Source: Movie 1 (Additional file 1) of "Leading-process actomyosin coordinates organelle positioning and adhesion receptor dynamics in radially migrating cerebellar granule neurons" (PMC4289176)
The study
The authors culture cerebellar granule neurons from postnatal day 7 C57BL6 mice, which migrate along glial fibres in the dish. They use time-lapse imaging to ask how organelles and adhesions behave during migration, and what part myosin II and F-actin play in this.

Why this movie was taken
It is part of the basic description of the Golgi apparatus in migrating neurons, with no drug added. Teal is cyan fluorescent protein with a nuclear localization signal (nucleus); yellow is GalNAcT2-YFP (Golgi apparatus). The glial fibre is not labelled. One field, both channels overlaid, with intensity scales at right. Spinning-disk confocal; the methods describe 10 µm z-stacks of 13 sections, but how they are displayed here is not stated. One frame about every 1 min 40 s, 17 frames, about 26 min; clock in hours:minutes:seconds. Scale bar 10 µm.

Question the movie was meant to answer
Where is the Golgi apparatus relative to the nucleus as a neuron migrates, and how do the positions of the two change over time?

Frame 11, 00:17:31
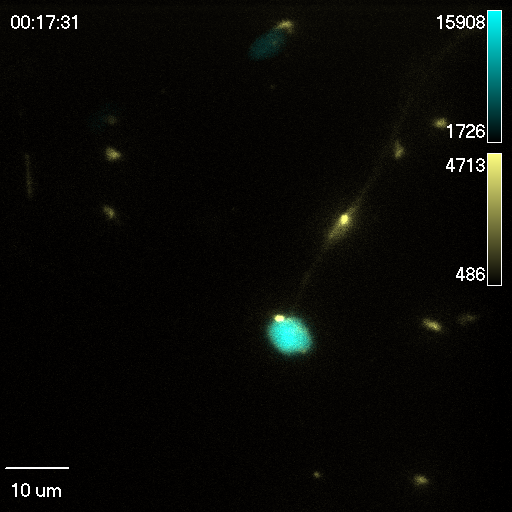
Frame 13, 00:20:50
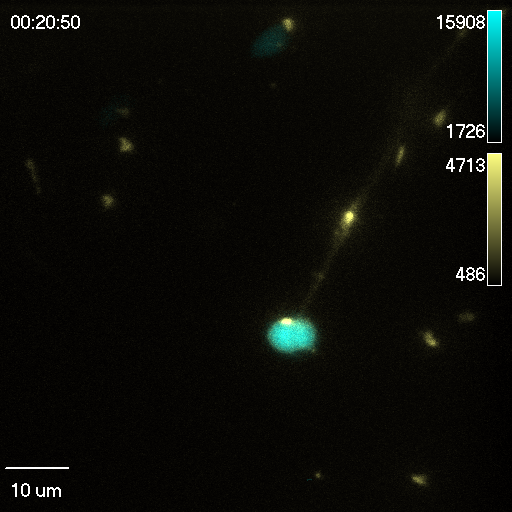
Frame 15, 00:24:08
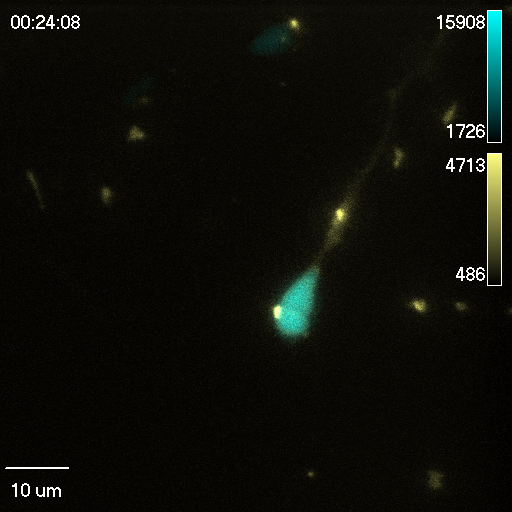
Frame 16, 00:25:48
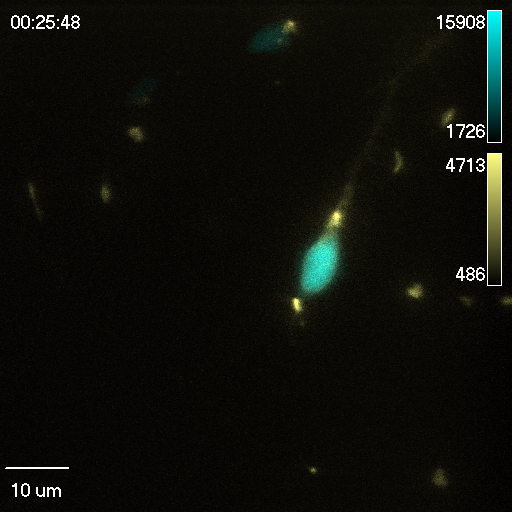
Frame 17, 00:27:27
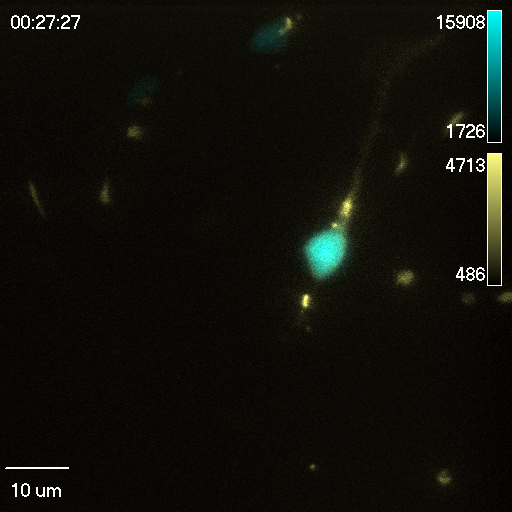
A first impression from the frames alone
A dimmer CFP nose forms first, then the nucleus stretches into a teardrop and jumps. Seen: at frame 14 a narrow nose, dimmer than the nuclear body, appears at the strand while the rear stays put. At frame 15 the teardrop looks uneven, with a tapering front and a rounder rear lobe. At frame 16 the whole nucleus is forward. Inference: this could be a thin nuclear lobe pulled locally from ahead, nuclear contents squeezed through a narrow neck, or a bleb or leak of NLS-CFP into the swelling. The last would mean brief envelope rupture, which is known in other cells migrating through constrictions. The frames cannot separate these because no envelope or chromatin marker is present.

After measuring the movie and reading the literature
Nucleus stretches forward, nose first, before jumping
In one migrating cerebellar neuron, filmed through one jump, the nucleus first pushed a thin, dim nose towards its leading process, then stretched into a teardrop and moved forward, with no leak of nuclear protein visible above the display floor.

In the one jump of the one NLS-CFP neuron filmed here, the nucleus deforms before it moves. At frame 13 it is a transverse oval. At frame 14 a CFP-positive nose, about 2 µm wide and 2.5 µm long, points into the leading process, while the rear edge moves only 0.4 µm. At frame 15 the nucleus is a teardrop with two faint lobes. At frame 16 it has jumped, its centroid moving 7.7 µm in about 100 s. The nose survives removal of yellow signal. The observation is confirmed.

What the nose is made of is not directly testable: there is no envelope, chromatin or rupture marker in this cell and no raw z-stack. I infer a thin lobe of the nucleus with its envelope closed (about 75%). CFP runs continuously from body to nose, and the front is a smooth taper one frame later. A uniformly filled lobe 1.5-2 µm wide would be about this dim in a summed projection.

Several measurements go against this. In a maximum projection the same lobe would be too bright, and the projection used is not stated. At equal width the nose (55 levels) is dimmer than the frame-15 tip (about 91). Yellow cytoplasm overlaps the nose. Extra flattening, blur or a chromatin-poor bleb would each fit.

A leak should put CFP into the process. The YFP-positive swelling ahead stays at the CFP floor, and nuclear CFP shows no lasting drop: 187k, 181k, 216k, 219k, 222k in frames 13-17. Both tests are weak. CFP below 1726 counts is clipped, and the sum is not conserved when the nucleus stretches. A small or quickly sealed opening is not excluded.

In 3 of 5 opened H2B-mCherry movies the nucleus has a forward nose or taper filled by histone; in 2 it does not clearly. Only Movie 11 resembles the order of nose, stretch, jump. In Movies 6 and 17 the taper persists, so a nose does not predict a jump. Red saturation hides any thinning in two of the three.

The paper prints frames 14 and 15 in Figure 1A without remark on nuclear shape in the passages I read. The nearest paper opened, a review, already describes extensive nuclear deformation and small-point forces in migrating neurons, and says rupture was not reported in young neurons with low lamin A. What is left is one timed example of a known kind. Its cause, pulling from ahead or squeezing from behind, is untested.

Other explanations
1. Chromatin-poor envelope bleb at the front (about 12%). For: the nose is dimmer than the frame-15 tip at equal width, and too dim for a maximum projection of a uniform lobe. Against: H2B fills noses in 3 of 5 other movies, though saturated red in Movies 6 and 11 would hide moderate thinning. Not testable in this cell.
2. NLS-CFP leak through a ruptured envelope (about 6%). For: dim nose overlapping yellow cytoplasm; 3% lower sum in frame 14. Against: CFP stops at the nose while YFP-positive cytoplasm continues, the swelling stays at the CFP floor in later frames, and the sum shows no lasting drop. A leak below 1726 counts, or one sealed within 100 s, cannot be excluded.
3. Tilted edge or focus change (about 3%). Against: narrow, on the process axis, becomes the teardrop. No z-stack to test it.
4. Movement during stack acquisition (about 4% as sole cause of the dim nose; may contribute). Stack duration is not known.
5. YFP spill: rejected by unmixing.

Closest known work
Nearest opened: PMC7080992, a review. Same: nuclei deform extensively in constrictions, and motors are proposed to apply force at small points on the envelope in cerebellar granule cells, citing Wu et al. 2018 (Development; not found in my searches, not opened). It states that rupture had never been reported in young neurons with low lamin A, whereas lamin B1 or B2 loss causes it. Left as new: only one timed example of a dim nose before a jump.
PMC7529418 (opened): NLS reporters escape into the cytoplasm on rupture; protrusions often come first. Escape is not seen here.
PMC11310688 (opened): Nesprin-2, kinesin-1 and dynein move granule-cell nuclei; no nose in passages read.
PMC12904361 (opened): chromatin hernias in migrating cerebral neurons by electron microscopy, frequent after cannabinoid-receptor loss or agonists; different neurons, not live.
PMC5331215, PMC4527285 (opened): no nose in passages read.

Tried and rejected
Yellow spill as the source of the nose: rejected. Leak test in the process: nothing above floor, but it cannot see CFP below 1726 counts. Integrated CFP: weak, since the sum rises 20% on stretching. Neighbour nucleus as bleaching control: unusable, it dims or defocuses. In a check the background field fails for frames 16-17 and the process mask grows as yellow background rises, so pixel counts are not interpreted. H2B thinning in noses of Movies 6 and 11: untestable in saturated red. Brightness along the Movie 17 nose: not measured. Width as full explanation of dimness: came out against (55 versus about 91).

